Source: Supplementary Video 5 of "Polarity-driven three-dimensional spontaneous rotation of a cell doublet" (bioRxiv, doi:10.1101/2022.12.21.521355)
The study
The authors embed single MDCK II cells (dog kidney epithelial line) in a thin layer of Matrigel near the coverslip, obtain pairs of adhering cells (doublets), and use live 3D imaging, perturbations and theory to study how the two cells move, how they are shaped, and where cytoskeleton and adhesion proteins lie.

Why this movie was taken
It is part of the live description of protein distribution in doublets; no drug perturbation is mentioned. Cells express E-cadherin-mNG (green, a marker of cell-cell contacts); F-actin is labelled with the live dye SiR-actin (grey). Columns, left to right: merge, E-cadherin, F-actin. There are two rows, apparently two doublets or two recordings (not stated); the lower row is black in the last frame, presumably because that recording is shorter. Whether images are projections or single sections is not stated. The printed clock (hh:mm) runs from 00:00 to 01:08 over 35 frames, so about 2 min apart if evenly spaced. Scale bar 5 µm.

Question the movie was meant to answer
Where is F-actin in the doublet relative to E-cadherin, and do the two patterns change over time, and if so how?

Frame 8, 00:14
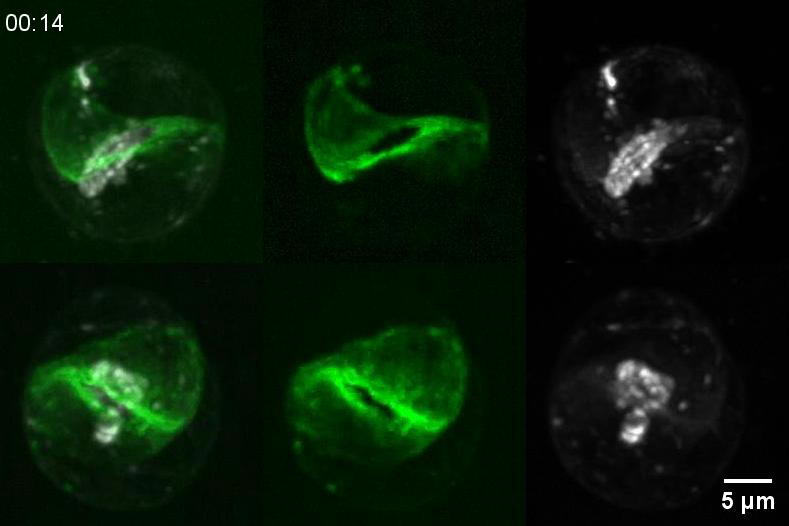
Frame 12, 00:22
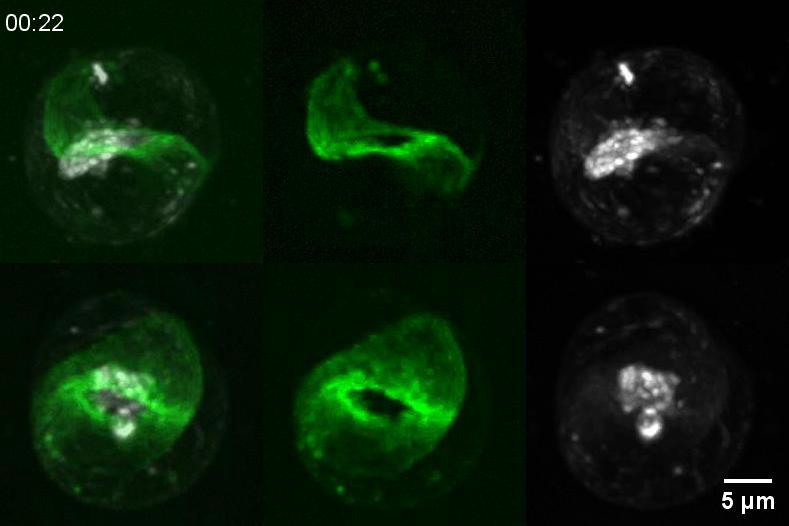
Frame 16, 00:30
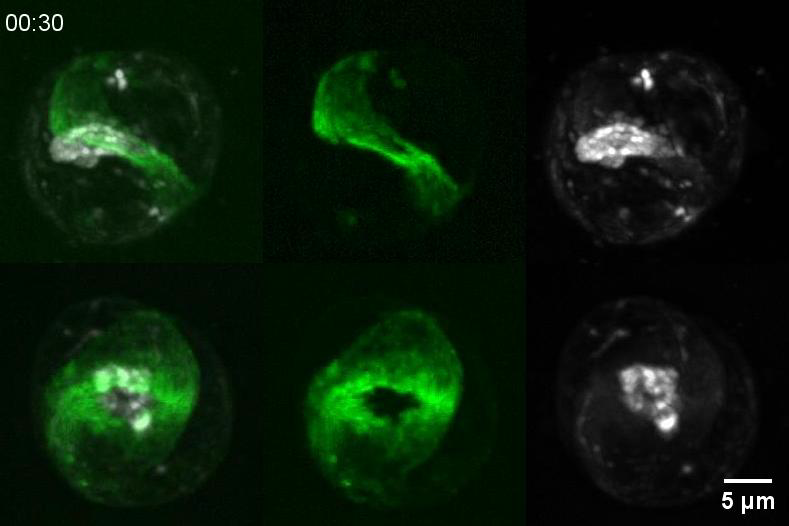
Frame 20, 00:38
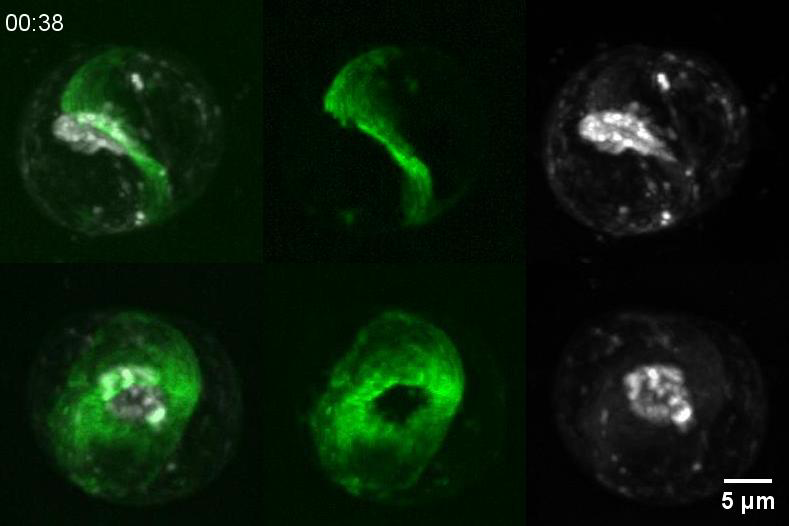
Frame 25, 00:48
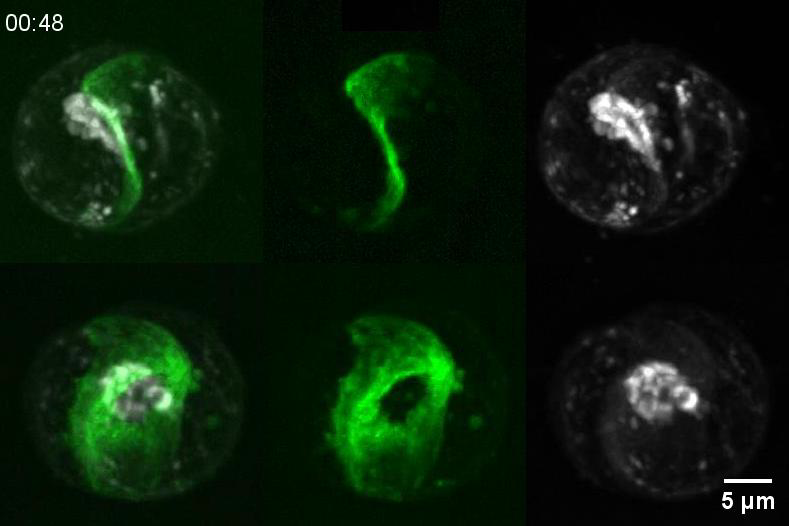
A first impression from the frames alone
Bright cortical actin clusters away from the contact sit on opposite sides of the pair and turn more slowly than the contact. Seen: the brightest cortical rod turns by roughly 120 degrees while the contact turns by about 155-175 degrees, and a second cluster near the opposite contact end grows from a few spots into a group. Inference: the clusters could be matrix-anchored or contractile sites against which the cells pull, one per cell, giving the off-centre forces needed for a torque. Myosin and adhesions are unlabelled, and projected positions could distort the angular lag.

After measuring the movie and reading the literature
Paired actin clusters near a rotating cell contact
In one of two filmed rotating kidney cell pairs, two bright surface actin clusters sit on roughly opposite sides, ahead of the ends of the cell contact, and appear in flat images to turn about 40 degrees less than it, but whether they really slip could not be tested without depth information.

The test that the claim most needs, cluster position in depth, cannot be run: the video gives flat images only. The comparison that could be run, against myosin, came out mostly against slower turning. In three of four doublets of the myosin movie, the dominant cluster kept pace with the contact (no 68-minute window of 27 reached a 40° lag); the fourth is ambiguous, with 10 of 27 windows reaching it on a jumping track.

What is seen is real but small in number. In one of two doublets, a bright actin rod lies in one cell and a group of spots gathers in the other, 170° apart at frame 10 and 147° at frame 34. The group grows while the rod fades, so growth is not only display brightening. The lower doublet shows no such pair.

Both clusters turn less than the contact in projection: rod 124° against 168° over 68 minutes, second cluster 66° against 107° from frame 10. The line joining them, which needs no centre, turns 76°. Specks outside stay still, so the stage did not drift.

Two parts of the reader's account weaken. The clusters are not clearly away from the contact: the rod stays within 1.4 µm of projected E-cadherin in sampled frames, and the second cluster ends about 0.5 µm from it. And rigid turning about an axis tilted by 17° would give 130° and 82°, most of the rod's lag and part of the other's. It misses the second cluster by 16°, and a slip model fits slightly better, but simulated tracks showed that this fit cannot separate no slip from 40°.

Fixed anchoring is disfavoured: both clusters travel at about 0.16-0.24 µm/min in the laboratory frame, even when the second pauses in angle. Contractile content, adhesion, pulling and torque are untested here.

The paper already reports, for myosin, opposite clusters near the interface, cluster movement of 0.1-1 µm/min, and perturbations linking clusters to rotation. The lag here, if real, is 0.08-0.11 µm/min, close to its 0.1 µm/min example. Figure 2 shows whole-doublet rotation as solid, with E-cadherin only. The nearest outside paper opened describes stationary front adhesions in migrating fly follicle cells.

What remains is one doublet whose two actin clusters may slip back toward an advancing contact. Three-dimensional stacks with myosin and paxillin would settle it.

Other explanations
1. Projection of rigid, slightly tilted rotation (about 0.5). For: 17° tilt gives most of the rod lag and part of cluster 2's; rod radius shrinks 0.71 to 0.55 R. Against: cluster 2 predicted -82°, seen -66°.

2. Real cortical flow toward the contact (about 0.3). For: both clusters and the centre-free line lag; projected lag is 0.08-0.11 µm/min, like the paper's 0.1 µm/min myosin example. Against: 3 of 4 myosin doublets show no sustained lag.

3. Fixed matrix anchors (about 0.05). Against: clusters travel at 0.16-0.24 µm/min in the lab frame, including the 'pause', while outside specks are still. Sliding or remodelled adhesions remain possible.

4. Turnover of spots rather than movement (about 0.3, not exclusive). For: cluster 2 is a changing group and the late rod splits into two bars.

5. Internal actin body or dye aggregate, not cortex (about 0.15, not exclusive). Needs z.

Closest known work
Nearest: the source preprint 10.1101/2022.12.21.521355 (opened; no PMC id found). Same: opposite clusters near the interface edge, cluster movement, torque, ablation, all for myosin. Left as new: only a projected F-actin lag in one doublet, unproven in 3D.
PMC8610420 (opened): migrating fly follicle cells; front adhesions of stress fibres stay still on the matrix, rear ones slide with the cell. Same idea of grips slower than the cell; differs in tissue and in having adhesion and myosin markers.
PMC12714399 (opened in part): rotating versus invading cysts, matrix deformation and focal adhesions; no cluster-versus-contact angle in passages read.
PMC11609601 (not opened, abstract opening only): MDCK two-cell polarity.

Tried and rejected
Stage drift: rejected (outside specks still). Wrong centre: rejected (8 px shifts; centre-free line also lags). Rigid-versus-slip 3D fit as proof: rejected, no power. Whole-annulus cross-correlation as cortex speed: discarded, the annulus can contain still gel specks and bins were 2°. My first reading that cluster 2 is stationary at frames 8-16: withdrawn, it moves inward 1.7 µm over frames 10-16. First SV7 ridge tracker failed for the upper-left doublet; tracking in the contact frame penalises rapid slip, but allows slow slip, and leaves that doublet ambiguous. Display scaling alone as cause of cluster 2 growth: rejected, the rod dims meanwhile.

